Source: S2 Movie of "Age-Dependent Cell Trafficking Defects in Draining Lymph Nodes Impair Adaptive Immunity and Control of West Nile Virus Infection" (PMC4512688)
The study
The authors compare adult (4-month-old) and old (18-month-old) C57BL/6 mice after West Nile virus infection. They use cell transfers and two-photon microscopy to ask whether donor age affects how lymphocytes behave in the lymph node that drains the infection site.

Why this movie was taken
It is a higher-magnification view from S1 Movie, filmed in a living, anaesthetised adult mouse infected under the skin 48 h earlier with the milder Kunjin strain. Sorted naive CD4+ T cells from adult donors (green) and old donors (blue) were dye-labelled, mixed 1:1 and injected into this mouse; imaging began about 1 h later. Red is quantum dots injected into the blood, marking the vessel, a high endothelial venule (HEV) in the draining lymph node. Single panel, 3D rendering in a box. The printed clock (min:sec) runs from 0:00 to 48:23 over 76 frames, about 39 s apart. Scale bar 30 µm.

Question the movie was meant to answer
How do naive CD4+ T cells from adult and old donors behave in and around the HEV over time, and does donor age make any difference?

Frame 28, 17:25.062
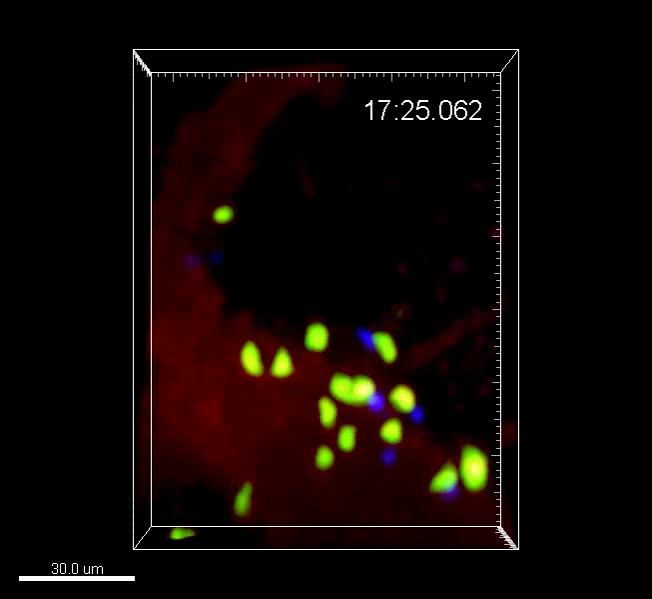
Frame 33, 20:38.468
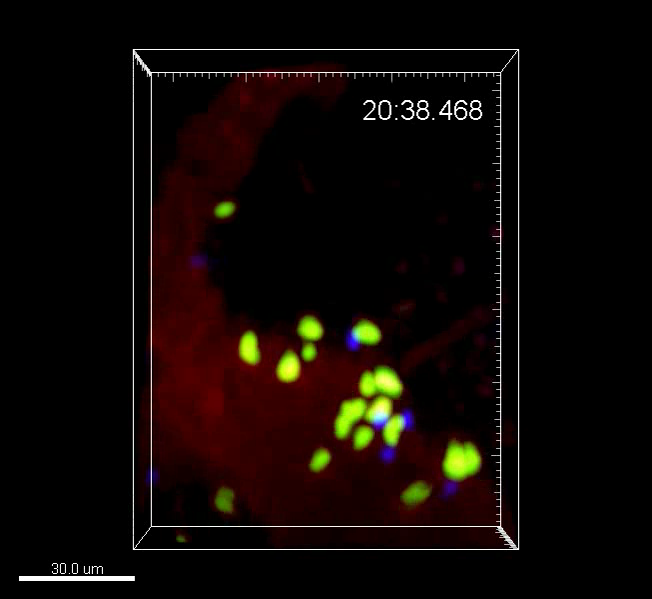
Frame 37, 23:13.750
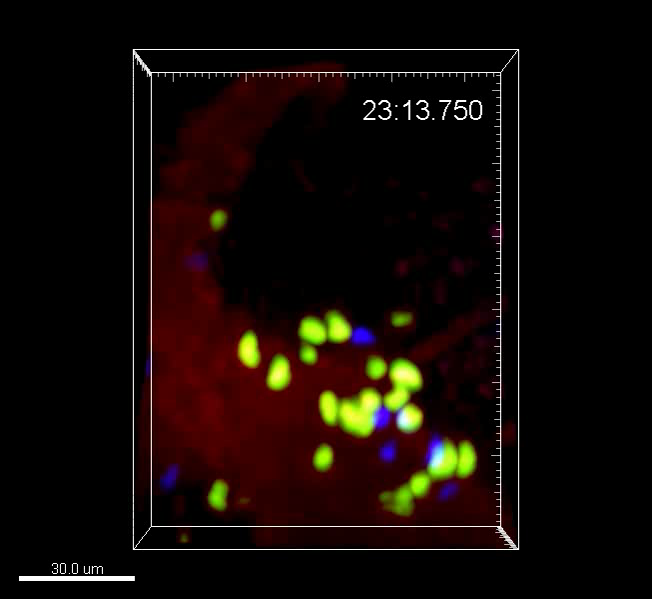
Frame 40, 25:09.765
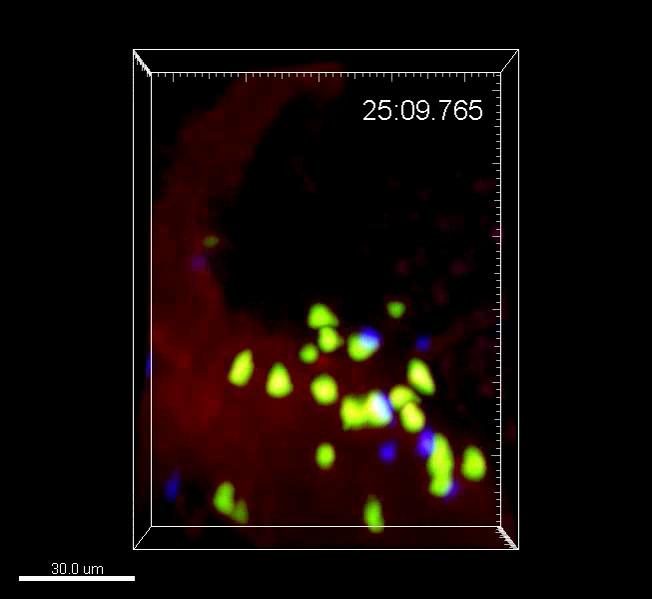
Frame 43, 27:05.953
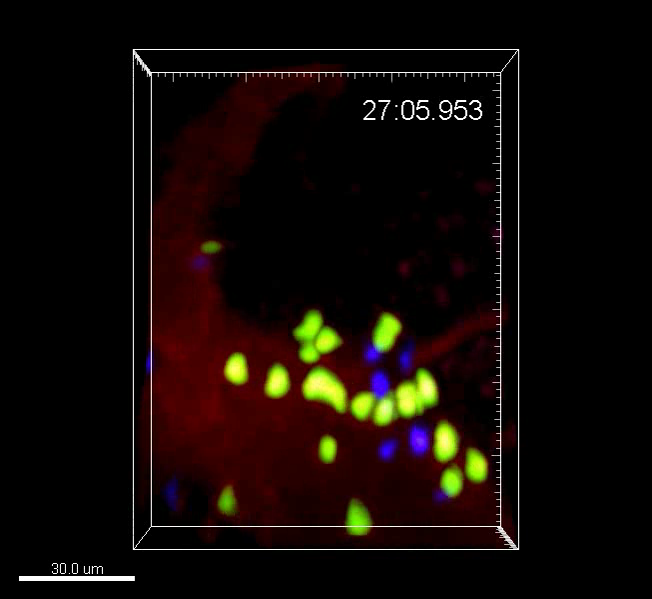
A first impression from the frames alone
Adult-donor T cells repeatedly appear and fade at one fixed spot outside the vessel, a possible depth portal that later becomes a gathering point. Seen: adult-donor signal appears and fades at nearly the same place in separate episodes. It is a faint spot at 16:07 that brightens to 25:48, a cell at 29:01 that fades by about 31:36, a tapered body at 34:11 that shrinks to spots, and a small cell again at 36:07-38:42. Adult-donor cells then cluster there from 39:59 to the end. The notes treat these as separate possible exits, but their shared position suggests a site property. Inference: cells may use a preferred passage in depth here, such as a perivascular channel, an endothelial exit site or the base of the branch. No clear old-donor cell fades in and out at this exact spot, although one lies close by. Known: in other work, T cells exit HEVs at preferred sites and follow perivascular channels. A single cell bobbing in and out of the imaged depth is the main alternative.

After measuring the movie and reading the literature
Two lingering T cells, no shown portal
Green (adult-donor) T cells do fade and reappear at one place just outside the lymph-node vessel, but the episodes can be explained by two lingering cells, and nothing in the movie shows a succession of cells using a fixed passage.

The claim of a passage in depth needs z positions and 3D tracks. These cannot be recovered from a rendered movie, so that part is untested. What can be tested is whether the episodes are separate, how many cells take part, and whether the place is unusual.

Naive T cells leave blood through the wall of high endothelial venules and often linger outside before entering the node. Here green adult-donor signal is absent until frame 26, faint but nearly continuous to 35, and a clear cell by 40-42. A second cell touches it at 42-45. The two then stand 7-9 um apart while the right-hand one fades over 46-51 and its neighbour shrinks over 53-55. Two dim spots coexist in all six frames 55-60. The right one returns firmly at 60-61; the left one probably at 62-64. Later arrivals join, and about four to five adult cells remain.

At least two cells therefore dim here, and one bobbing cell cannot be the whole account. Two residents can explain every listed episode before the later arrivals, though identity through the contact and through the empty frames 50-51 is inferred. No cell is followed passing through.

One re-check went against me. My earlier count, making another site busier, came from a body flickering around a detection threshold, and I withdraw it. A stricter test finds five in-place fades in the movie, two of them within 10 um of this spot, which holds 4.3% of green occupancy. That hints at local enrichment. However, the site was chosen after the fact, the test misses some visible fades, and the two events are probably one cell's arrival and loss. A cell at the upper left also dims and returns nearly in place.

Part of the brightening coincides with a whole-image step at frames 36-37. A common focus shift was not established. S1 repeats the fades but is the same recording; S3 and S4 have no labelled vessel.

The best explanation is lingering cells near the limit of detectable depth. A true exit site remains possible: the paper boxes an extravasation 'hot spot' on the upper margin in Fig 4D-E, which I could not match to this spot. Shared exit sites with a perivascular channel and cell pockets outside these vessels are known. A depth passage, or one favoured by donor age, is not shown.

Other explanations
1. A fixed depth passage used by successive cells. FOR: at least 2 cells dim within about 10 um, B's tail points at the other spot, C fades in nearby, 2 of 5 strict fades lie here. AGAINST: those 2 are probably one cell arriving and leaving; 0 cells seen to enter and emerge elsewhere; z unknown. About 12%.
2. One cell bobbing throughout. FOR: alone explains 26-42. AGAINST: two objects side by side at 46-49 and 55-60. As the whole account about 2%.
3. Gain or refocus change alone. FOR: whole-image step at 36-37. AGAINST: spot exists from 26 and the fades at 46-55 have no matching step. About 4%; a contributor.
4. A trans-wall or perivascular-channel exit hot spot as in PMC9715433. FOR: it is at the margin and cells gather later. AGAINST: no wall label, no 3D tracks. About 17%; it can coexist with the best explanation.
XY drift: background puncta move <0.5 px in sampled frames 31-56; 1.0 px at 61 and 2.6 px at 66, when cells enter the patch; and 1.9-2.0 px in frames 1-11, before the event.

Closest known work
Nearest: PMC9715433 (opened, passages): several T cells cross endothelium and reticular cells at shared HEV sites (means 2.5 and 2.8 cells per hot spot in 3 h) and crawl in a perivascular channel. Same: shared sites and perivascular dwell. Differs: labelled walls, 3D tracks.
PMC6581778 (opened, passages): transmigrated lymphocytes collect outside HEVs in dynamic pockets that fill and empty, 40 min movie. Same: gathering just outside. Differs: resting node.
PMC4512688 (source, opened): 'hot spot' in Fig 4D-E.
Exit ramps are cited as prior work in PMC9715433; original not found by search.
Left as new: only the in-place fading beside one branch, from about two cells in one recording, cause untested.

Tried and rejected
Withdrawn from my first version: 'fade-and-return is more frequent at the lower left (4-6 episodes against 2)'. Those detections are largely a dim body flickering around the detector's 160 cut-off near the box edge, so the count does not show that the site is ordinary. Also withdrawn: S1-S2 r=0.75, whose S1 region included neighbour B; a tight region gives 0.80.
Common z drift: not established. XY drift: too small in central frames. S2 depth crop as sole cause: S1 fades too, though S1's depth range is not printed. Fig 4D frame match: inconclusive. Old-donor absence: too few blue cells, and S1 has blue background there.

